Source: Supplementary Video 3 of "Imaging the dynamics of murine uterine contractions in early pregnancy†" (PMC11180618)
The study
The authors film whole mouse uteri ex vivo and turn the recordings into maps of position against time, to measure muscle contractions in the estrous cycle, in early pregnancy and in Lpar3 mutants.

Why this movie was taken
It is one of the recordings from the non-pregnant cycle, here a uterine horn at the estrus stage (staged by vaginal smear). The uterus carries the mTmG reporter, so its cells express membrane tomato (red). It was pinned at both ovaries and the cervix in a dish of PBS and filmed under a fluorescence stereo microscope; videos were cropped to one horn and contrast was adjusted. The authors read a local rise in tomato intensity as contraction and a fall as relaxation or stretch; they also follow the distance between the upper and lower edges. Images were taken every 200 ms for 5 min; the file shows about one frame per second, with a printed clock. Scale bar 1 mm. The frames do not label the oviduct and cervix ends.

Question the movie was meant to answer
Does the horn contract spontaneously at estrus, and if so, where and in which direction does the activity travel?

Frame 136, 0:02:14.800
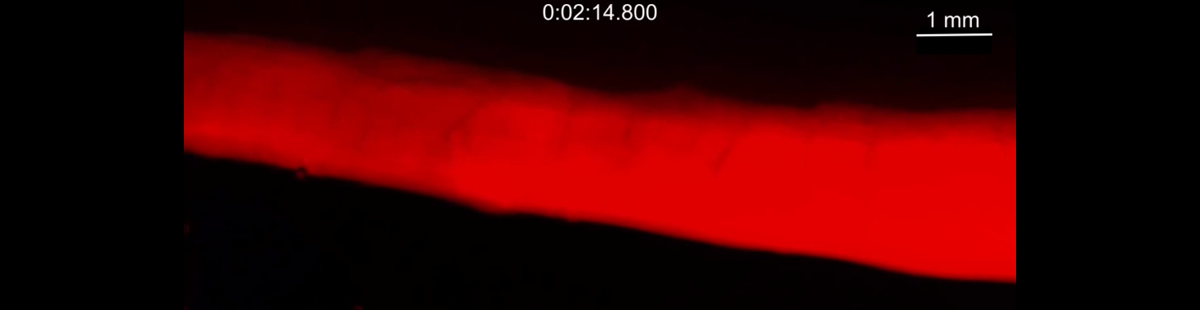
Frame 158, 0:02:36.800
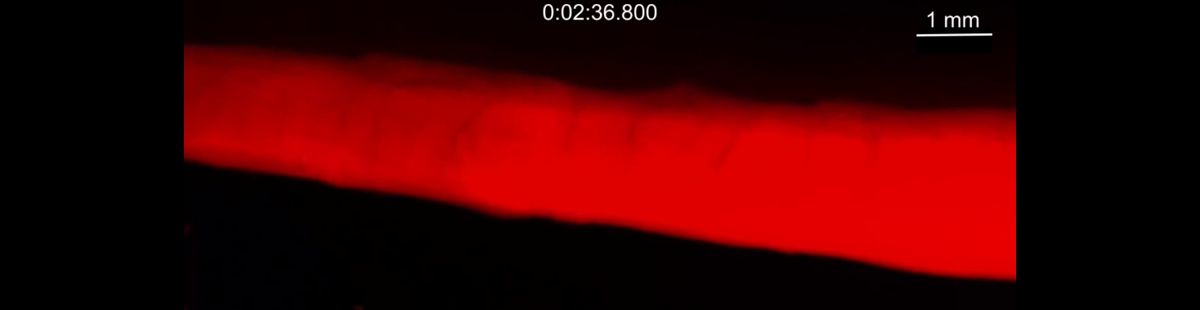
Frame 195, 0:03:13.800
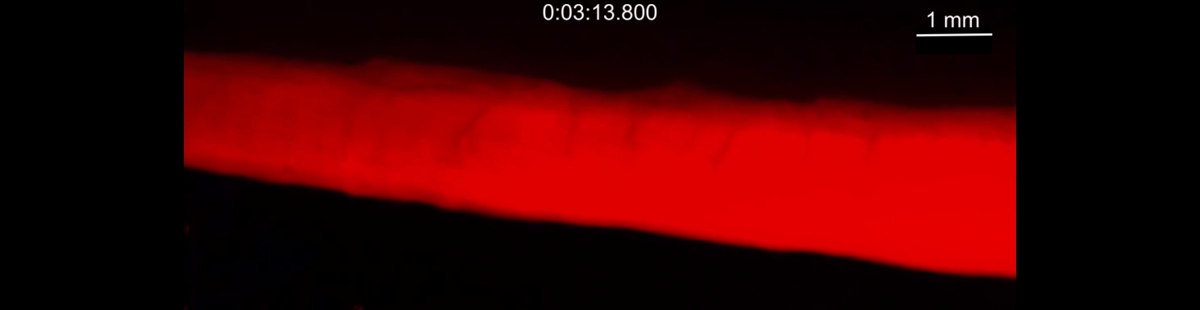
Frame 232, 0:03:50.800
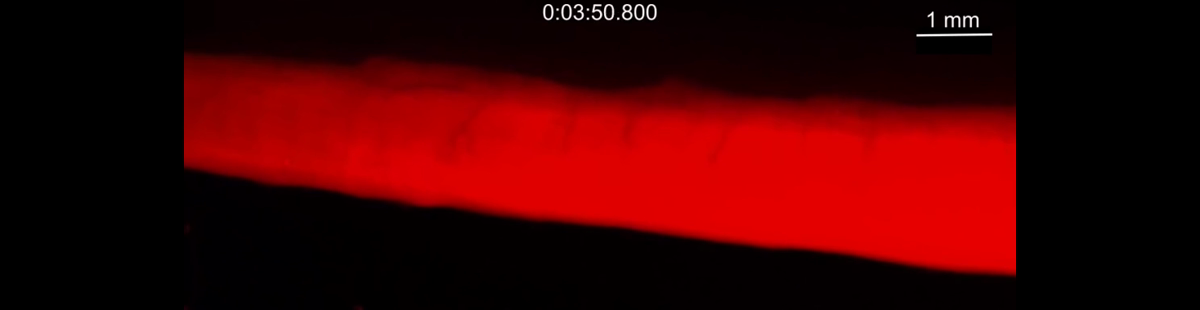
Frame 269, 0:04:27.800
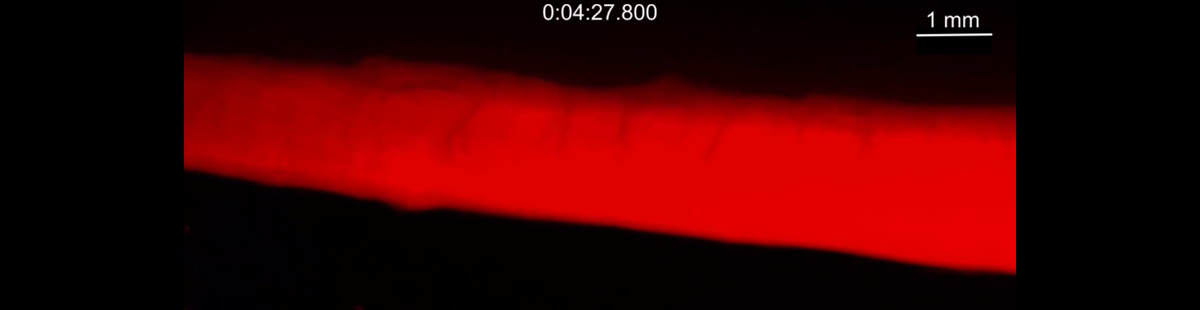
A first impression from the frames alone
A particle stuck to the wall seems to come up from the underside and move onto the face of the horn, so the narrow half probably rolls about its long axis. Seen: a small ring-like body is absent at frame 127, sits on the lower border at frames 136-144, and from frame 153 a faint dot lies at nearly the same axial position but inside the outline. By about frame 178 the dot is roughly 0.3 mm from the border by eye, and it stays there to the end. Note 7 said the horn covered the body. A dot that stays visible on the face fits better with a surface particle carried from underneath to the front. Inference: on a tube about 1.5 mm wide this would be a rotation of tens of degrees between about 2:06 and 2:57, as the narrow end swings back. That would turn rolling from a caveat into a measured motion. It would also weaken the reading of the late lower-wall brightening and steps (notes 7-10) as muscle tone. Twist could come from oblique fibre pull, from mesometrial tension, or from passive unwinding on the pins. Uncertain: that the dot and the ring are the same object.

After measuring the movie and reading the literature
Stray speck passes horn edge; no large roll
In one filmed mouse uterine horn a small see-through body and a separate bright speck pass from the lower edge onto the face, but wall markings in the tracked region do not turn with them, so they do not show the horn rolling by tens of degrees.

What could not be done comes first. The original 200 ms frames are missing, there is one event in one horn, and no test settled what moves the body.

The reader saw a ring on the lower border, later a dot inside the outline, and inferred a roll of tens of degrees. The marks are real. A transparent body about 0.18 mm wide shows at the border from frame 130 to about 144. A bright dot ends 0.31 mm inside and stays to the last frame. But the dot is not the ring: in 4 of 4 clear frames both are present, the dot about 0.12 mm further in. The ring fades into what seems a faint dark patch, and patch and dot keep nearly the same offset to the end.

A large roll fails its test. On a cylinder the dot calls for about 21 degrees. Of matched windows on the face, 32 of 32 moved less than in a synthetic 21-degree roll, and 34 of 34 less than in a 10-degree one. The pair should also have spread from about 10 to 16 px and did not. Against my reading, 8 of 34 windows, all close to or right of the pair, reached the 5-degree control, so a small turn remains possible; the strip within about 10 px of the border was not tested; and an early stretch, before this event, shows one shift of 12 units.

What carries the pair is inferred. Its height in the picture hardly changes while the border falls about 20 px past it. Between frames 150 and 178 it goes left while wall to its left and right goes right, although 3 of those 10 wall windows failed the check. Both suit loose or slipping debris. Against that, the dot shares some fast jitter with the border (r 0.56, null 0.42), and a widening gap to the right suits an opening crease. I favour debris, about 50 to 30.

A similar ring body lies on the border in 1 of 2 other recordings (Video 4, also estrus); it slides along and never climbs the face. In Video 1 roll could not be tested.

The paper does not discuss roll or particles in the parts read, but its estrus map in Supplementary Figure 2 carries a blip near the right place and time. The nearest paper opened, on rabbit uterus, already discards organ edges because of rotation and parallax. What is left is a modest negative: this particle gives no ground for replacing the late lower-wall reading by a large roll; whether that reading is muscle tone was not tested here.

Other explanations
Roll of tens of degrees of the whole end: about 5%. For: dot moves inward about 0.2 mm at nearly constant width (122-128 px). Against: 0 of 32 matched windows reach the 21-degree control; constant pair offset; opposite axial motion. 
Roll or twist of about 5 degrees: 40-50% as an addition. For: 8 of 34 windows at or above the 5-degree control; opposite sign at x 240, up to +6 units in checked windows. Against: no-roll tracker error is up to 2.9 units; typical |dy| over the movie 1.6, 95th percentile 5.8. Elsewhere in time, f1-49, one place near x 440 shifts by +12 units, so larger early turning is not excluded; it is outside this finding. 
Opening crease: about 30%. For: a bright streak right of the ring goes x 318 to 350 while the dark mark goes 301 to 285, gap about 17-26 to 65 px, 0.2-0.3 to 0.85 mm by f200. Against: wall left of the pair does not move left with it. 
Ring lost behind the horn, separate wall dot: about 10%. 
Single object changing appearance: rejected, 4 of 4 clear frames show both. 
Display or compression artefact: under 3%; dot seen over 150 frames, no saturation there (maximum 196-203).

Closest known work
PMC6882407 (opened, passages; nearest): video maps of rabbit uterus; sites near the edge of the organ profile are left out because artefacts from rotational movement and parallax could occur. Same concern; other animal, carbon black markers; no roll measured from a particle in the passages read. 
PMC5900429 (opened, passages): review of video mapping; discusses how independently moving edges affect the midline and the use of a longitudinal surface structure as reference. 
PMC11180618 (source, opened): plots the blip, says nothing on it. 
Left as new: only a negative check, that this one particle does not show a large roll. Three searches found no paper measuring roll of a mouse horn; weak evidence of absence.

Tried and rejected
Forward blob tracks from f132 jumped to the bright border shoulder; replaced by back-tracking from f225 and a compact-blob score, whose per-frame search locked onto the border at f140-149 and f161; not used. Raw-coordinate patch tracking used a clipped upper edge; replaced by checks. In a check the dark minimum locks onto the border corner from f142, and the bright point at f142 too; only f131-139 are used. In a check the strip tracks after f178 mostly fail the forward-backward check and decide nothing. My first report rated crease and loose debris equal; a check moved me toward loose debris. A lens-type reading of the ring is inference; bubble, fat droplet or cell clump is unknown. The reader's own test on the original 200 ms frames cannot be run; they are not available.

